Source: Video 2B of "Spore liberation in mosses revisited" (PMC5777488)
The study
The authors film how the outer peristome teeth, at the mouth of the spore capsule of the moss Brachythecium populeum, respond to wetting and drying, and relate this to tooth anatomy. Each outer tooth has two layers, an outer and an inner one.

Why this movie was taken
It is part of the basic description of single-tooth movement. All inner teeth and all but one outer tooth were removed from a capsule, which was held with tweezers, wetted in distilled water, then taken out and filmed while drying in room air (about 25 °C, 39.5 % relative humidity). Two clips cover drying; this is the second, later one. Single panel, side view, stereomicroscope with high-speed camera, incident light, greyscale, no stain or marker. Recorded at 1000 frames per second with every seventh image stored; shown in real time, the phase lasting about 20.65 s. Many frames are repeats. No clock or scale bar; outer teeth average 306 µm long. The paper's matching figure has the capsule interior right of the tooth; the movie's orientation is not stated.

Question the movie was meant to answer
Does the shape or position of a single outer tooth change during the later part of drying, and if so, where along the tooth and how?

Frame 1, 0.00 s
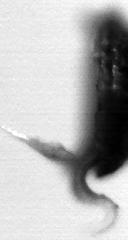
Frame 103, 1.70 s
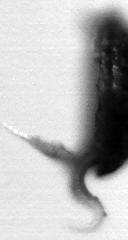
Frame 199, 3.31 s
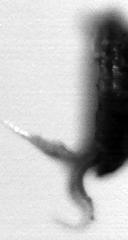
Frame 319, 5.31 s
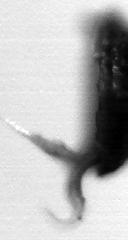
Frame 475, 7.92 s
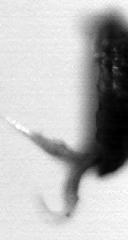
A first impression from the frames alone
Two overlapping strips, or two edges of one twisting tooth, move past each other. Seen: early on, the dark spot lies on the outward, convex edge of the curl. After about 10 s a pale blurred arc appears outside it, and by the end the spot lies well on the concave side. Along the lower tooth the blurred margin stays on the mouth side, so sharp and blurred contours seem to cross along the length. Inference: two halves of a split tooth, or two neighbouring teeth, bending by different amounts, or one tooth twisting about its axis. The background says only one outer tooth was left, so this affects what the curvature represents.

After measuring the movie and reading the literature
The filmed "single tooth" contains two moving strips
In the one specimen filmed while drying, the moss tooth described as the only one left is two strips, one sharp and one blurred, which separate for about a second in the earlier clip and then overlap, so the second strip can be mistaken for a twist of the first.

First, the limits. This is one specimen in one drying run. The main clip by itself never shows empty space between the two contours (0 of 413 kept frames), and no available view can tell two neighbouring teeth from two halves of one tooth.

A moss capsule opens as its teeth dry and curl. The paper filmed what it describes as the only outer tooth left and traced its axis. The first reader saw two contours crossing along it, with a dark spot moving from the outside to the inside of the curl.

That observation is real. The capsule is still to 0.05 px, while the spot's distance to background on the convex side grows steadily from about 3 to 13 px, leaving it 5 px from the concave edge. The outer band is one-sided, so it is not simple haze. The shift is gradual rather than starting at 10 s.

The cause becomes visible in the earlier clip of the same capsule. In Video 2A, 29 of 131 late kept frames, all between 823 and 879, have background-level grey between two limbs: 231-241 against 236. Each limb has its own tail. One intact ribbon cannot show empty space between its margins. The limbs then close, from 27 to 14 px apart, and their profiles carry across into the first frame of 2B (five rows, r 0.87-0.97). I therefore read the two contours of 2B as these two limbs overlapping (92%); this last step is inferred.

Whether they are two neighbouring teeth (52%) or a torn tooth (40%) is untested. Different focus and the fork-like look of adjacent teeth in the intact peristome favour neighbours; the stated preparation and a base that merges in projection favour a tear. The blurred limb reaches given slopes about 0.4 s later, but it never reaches the sharp limb's maximum slope and ends at a different one, so view angle or different final shape may contribute as much as timing. Twisting of either strip in 2B is not excluded; it is simply not needed.

The paper does not mention a second strip. Methods say all but one outer tooth was removed, and Figures 3 and 4 draw one line. The S-shape and hook stand, since Fig 5, Fig 6 and Video 3B show similar forms. The consequence is narrow: curvature or width taken from the outer silhouette of 2B would mix two bodies. I score it as a preparation artefact that matters to anyone re-measuring these two clips.

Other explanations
1) One tooth split lengthwise, possibly during dissection: about 40%. For: V-shaped common base in projection, one tooth intended. Against: strong difference in focus, and a gap (about 60-75 µm, inferred scale) at least the mean mid-width of a whole tooth (57 µm); splaying halves could still do this.
2) One intact ribbon seen obliquely or twisting: about 5%. For: 2B never shows empty space (0 of 413), and a constant edge offset on a curved ribbon makes projected edges cross without twist (geometric inference, not fitted). Against: empty space and separate tails in 2A. Additional twist of each strip in 2B is not excluded.
3) Out-of-focus haze only: about 1%; one-sided in 2B, a separate dark limb in 2A.
4) Tooth plus a detached layer or an inner-peristome remnant: about 2%; isolated layers do not take the S-shape in water and inner teeth do not move, though a layer detached along its whole length in air was never tested.
5) Drift or repeated frames: excluded.

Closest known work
Nearest: PMC5777488 (opened, the source). Same specimen and movement; it reports one tooth and says whole-peristome movement is identical to that of a single tooth. What is left as new is only that this preparation holds two strips and that they are not in step. PMC6303758 (opened at keyword passages): exostome teeth of nine species with perfect peristomes open and close with humidity; nothing found on two strips or tooth-to-tooth timing. PMC10656297 (opened at keyword passages): Regmatodon peristome movement, no relevant match. PMC11282784 (opened, keyword search, no match). PMC7593322 (abstract only, not opened): Octoblepharum teeth whose two cell rows separate, so lengthwise division is known in another family. Four searches in all; older works (Ingold, Steinbrinck, Lazarenko) were not readable here.

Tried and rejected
Direct detection of a gap in 2B: none (0 of 413). Pure time lag: not upheld, since slopes never reach the same maximum or end value. Haze and drift: rejected. Automatic tracing of the full blurred limb: incomplete, so not used to decide half-tooth or whole tooth. Depth from blur: not possible without the optics. The change of order at 2A frames 761-811 was judged by eye only. The grey wedge left of the rim in 2B is not seen as such at the end of 2A; not resolved, and it may also change profiles near the base.

